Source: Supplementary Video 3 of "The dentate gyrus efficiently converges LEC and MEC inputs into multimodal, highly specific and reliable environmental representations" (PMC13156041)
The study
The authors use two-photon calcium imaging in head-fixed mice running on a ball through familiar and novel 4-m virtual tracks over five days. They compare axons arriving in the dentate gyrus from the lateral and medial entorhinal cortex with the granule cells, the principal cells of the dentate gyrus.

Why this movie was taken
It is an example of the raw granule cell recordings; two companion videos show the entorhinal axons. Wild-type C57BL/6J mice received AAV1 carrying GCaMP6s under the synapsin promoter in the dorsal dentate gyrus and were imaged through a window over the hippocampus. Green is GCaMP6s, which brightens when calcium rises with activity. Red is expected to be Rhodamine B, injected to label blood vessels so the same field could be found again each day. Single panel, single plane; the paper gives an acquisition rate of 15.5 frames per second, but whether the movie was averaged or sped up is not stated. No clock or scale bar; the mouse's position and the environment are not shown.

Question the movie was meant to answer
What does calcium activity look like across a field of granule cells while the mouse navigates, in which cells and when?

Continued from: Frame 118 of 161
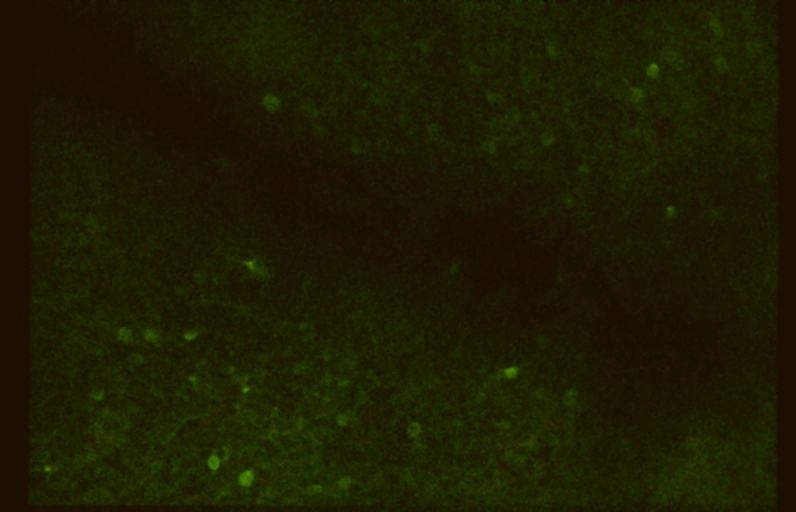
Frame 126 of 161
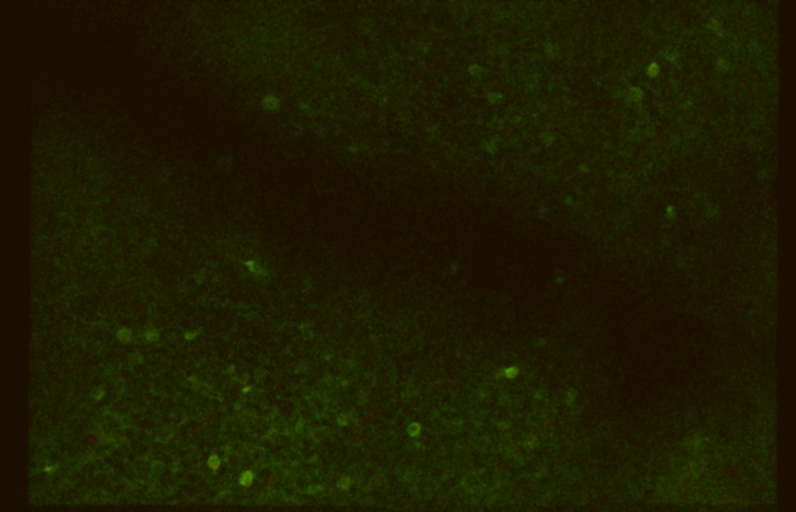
The recruit between the crescent-shaped cell and the first cell to fire bursts again. Its ring, which had been fading, climbs from about frame 119 and has nearly doubled by frame 126, roughly 0.5 s at the acquisition rate, becoming brighter and more complete. Nearby cells hold steady or dim over the same frames, so renewed calcium entry explains this better than a focal shift. A granule cell that enters the active group can evidently be driven past threshold more than once within about 1.5 s. Repeated entorhinal input is a likely cause, but is not shown.

The lower-edge recruit now dims, about 0.8 s after its peak, as expected when calcium is cleared and GCaMP6s releases it. The small soma far above the band holds its signal. The first cell to fire stops declining near frame 121 and turns slightly upward, perhaps with a few new spikes. The crescent-shaped cell weakens further as a thin extension returns beside it.

Above the band, another soma, faintly visible when the clip began, emerges as a ring by frame 125. Its rise is slow, so firing there is probable but less certain.

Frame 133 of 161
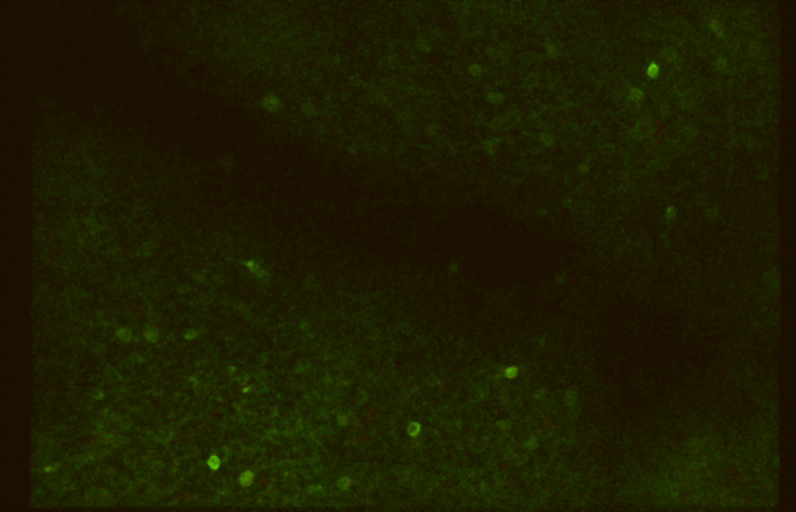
Two granule cells on opposite sides of the dim band burst again, together, while most of the layer stays quiet. The lower-edge recruit and the small soma far above the band turn upward at about frames 128-129 and roughly double by frame 133, about 0.3 s at the acquisition rate. Neither cell's larger neighbour brightens with it, so fresh calcium entry fits better than a focal shift.

This is the third time the pair has risen together, twice within about a frame. The repetition makes common entorhinal drive, or some other shared input, likelier than coincidence, although direct evidence of the input is absent.

The recruit between the crescent-shaped cell and the first cell to fire climbs a little more and then levels off with its ring intact, consistent with calcium still high after its second burst. The first cell to fire also brightens steadily, by about a fifth over the interval, so it is probably spiking again. The ring-shaped soma that emerged above the band stays visible rather than flickering out, which modestly supports activity there. The spot inside the band fades and shows no such persistence.

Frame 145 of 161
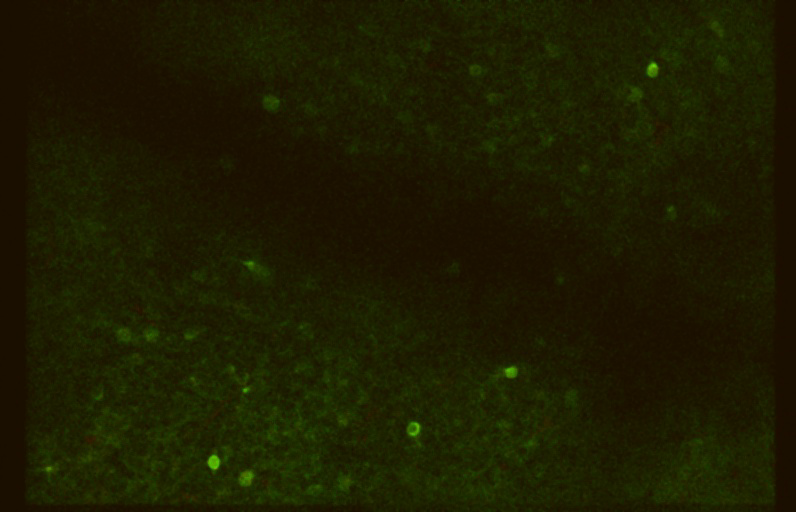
The small active group reaches its strongest activity so far, without a convincing new member, in about 0.8 s at the acquisition rate. The recruit between the crescent-shaped cell and the first cell to fire bursts a third time: from about frame 138 its ring brightens by half, peaking near frame 144. Each of its rises adds to signal not yet cleared, so GCaMP6s sums successive bursts.

The lower-edge recruit climbs to its highest signal near frame 140, well above its first peak, and then begins to fall. The small soma far above the band peaks near frame 135 and dims slightly. The neighbour of each changes little. The first cell to fire also gains about a fifth and returns close to its first peak, so several members of the group are bright at once. The ring-shaped soma above the band reaches its own modest peak near frame 141.

The crescent-shaped cell is now dimmer than its two steady neighbours, at about a fifth of its peak. Permanently high resting fluorescence no longer fits; early firing, a second weaker burst and then silence fits better, although lost focus could contribute.

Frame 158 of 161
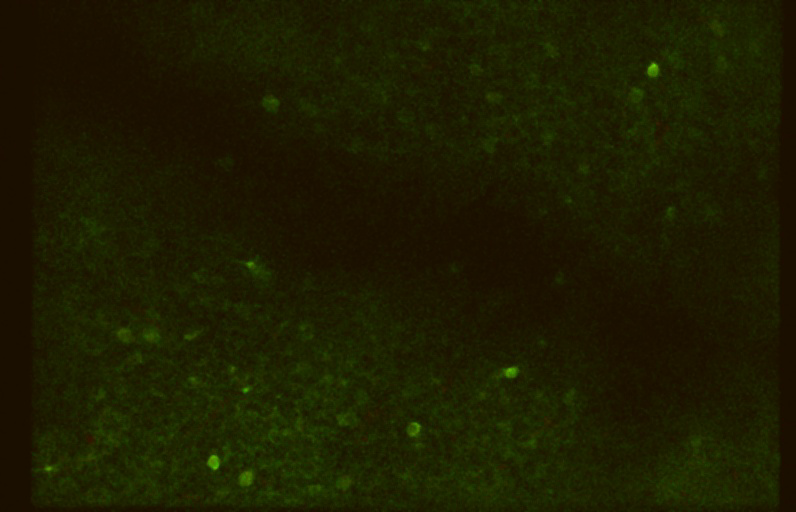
Some active granule cells move back toward baseline while others hold, and no cell clearly joins them in about 0.8 s at the acquisition rate. The recruit between the crescent-shaped cell and the first cell to fire loses about a third of its signal, its ring fading steadily. The lower-edge recruit falls by roughly a fifth while the larger cell beside it keeps a steadier signal, and the ring-shaped soma above the band fades quickly. These falls in place fit calcium extrusion and GCaMP6s unbinding after spiking slows, and support the earlier rises as real bursts.

The small soma far above the band stays bright and the first cell to fire dims only a little. Their partners' decline makes this persistence notable: continued spiking probably offsets clearance in these two.

The crescent-shaped cell stays faint and looks tapered, a thin remnant of its earlier outline.

Over the movie, a few cells burst, fade and often burst again among mostly quiet neighbours, consistent with sparse coding. Without the mouse's position, these bursts cannot be assigned to places.

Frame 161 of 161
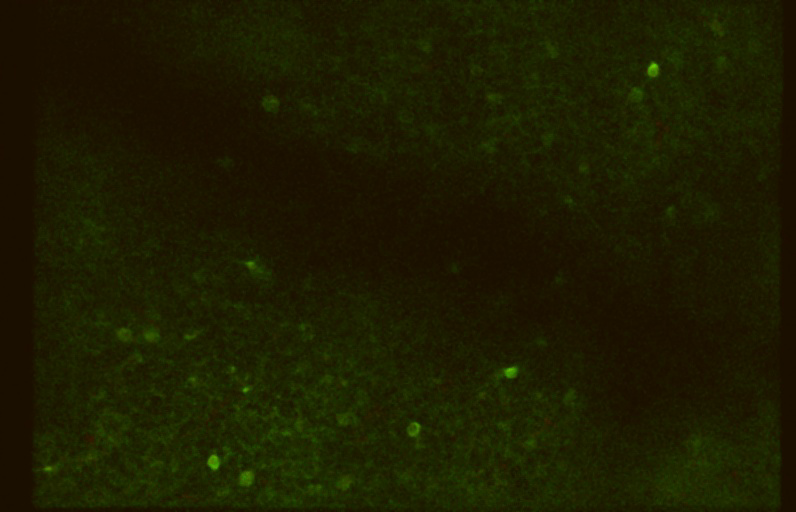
The granule cell population does not visibly change state over these last frames, about 0.2 s at the acquisition rate. No silent cell joins, and the active few hold their GCaMP6s signal: the lower-edge recruit, the recruit between the crescent-shaped cell and the first cell to fire, the first cell itself and the small soma far above the band. That is too short for slow calcium clearance and indicator unbinding to show, so steady brightness here cannot separate a pause in firing from continued low-rate spiking.

The movie ends before any of these four cells reaches the level from which it rose. The crescent-shaped cell, the brightest at the start, is now a thin, tapered sliver at about 15% of its peak beside two neighbours that have not changed. Its long fall therefore reflects reduced calcium in that cell more than a general loss of focus, though a small shift at its edge cannot be excluded.

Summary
Granule cells receive entorhinal input, and strong inhibition normally keeps most of them silent; perforant-path inhibition exceeds excitation about fourfold in vivo (PMC12697386). GCaMP6s reports the bursts that get through. The movie lasts about 10 s if frames follow the 15.5 per second acquisition rate.

Most somata stay level throughout. The crescent-shaped cell and a compact cell above the band are active as the clip opens, peaking at about 0.8-0.9 s (frames 12-14). The first cell to fire below the band rises at 1.2 s (frame 18). Two recruits and a small soma far above the band follow at 1.6-1.9 s (frames 25-30). All decline by 5.4 s (frame 84). At about 5.7 s (frames 88-90) the crescent-shaped cell, the compact cell, the first cell and one recruit fire again together, and a new cell joins at 6.1 s. The lower-edge recruit and the small far soma rise together at 6.7 s and again at 8.3 s (frames 103 and 128), and the new cell bursts three times. Four cells are still bright at the end, while the crescent-shaped cell has fallen to about 15% of its peak.

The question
The movie answers this partly. Seven cells, scattered on both sides of the band, show clear transients, and an eighth soma above the band shows a slower, less certain one, among mostly steady neighbours. Most of the sharper rises take about 0.3-0.6 s and half-decays about 1.2-2 s. The displayed frames blend about half a second of recording, so rise times are upper limits and the order of near-simultaneous onsets is unknown. Frames 18-28 show the clearest onset, 36 to 84 the decline, 88-101 the renewed firing and 118-145 the strongest activity. Such sparseness agrees with other imaging of granule cells, where only small fractions exceed one transient per minute (PMC9585038).

The background texture and inactive cells stay stable, so sustained depth drift does not explain the main events; brief shifts remain possible. In active somata the second channel follows the same activity, more heavily averaged, so it is not a calcium-independent reference.

The movie does not show where the mouse was, whether it was running, or whether the track was familiar. "When" therefore means time within the clip only. Silence cannot be separated from absent GCaMP6s in unseen cells, and identity as granule cells rests mainly on location.

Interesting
First, the lower-edge recruit and the small soma far above the band rise together three times, on opposite sides of the band, and their rises are far better aligned than when one trace is shifted in time. I am fairly confident of the pairing within this clip. They may share an entorhinal input or belong to one ensemble. Many laps, with simultaneous axon imaging, would test it.

Second, four cells fire again within about 0.2 s near frame 89, including the crescent-shaped and compact cells, which follow nearly parallel courses throughout. This could reflect shared drive or a moment of reduced inhibition. Confidence is lower, because a single event could be chance. Traces aligned to position and running speed, with interneuron recordings, would help.

Third, every clearly active cell rises more than once, so activity seems concentrated in a few excitable cells. Repeated spatial drive, intrinsic excitability, or GCaMP6s itself, which can raise granule cell excitability (PMC10998915), are possible causes. Confidence in the repetition is high, in the cause low. Repeating the recording with weaker expression or another indicator, and post hoc Prox1 and GAD67 staining, would separate these.

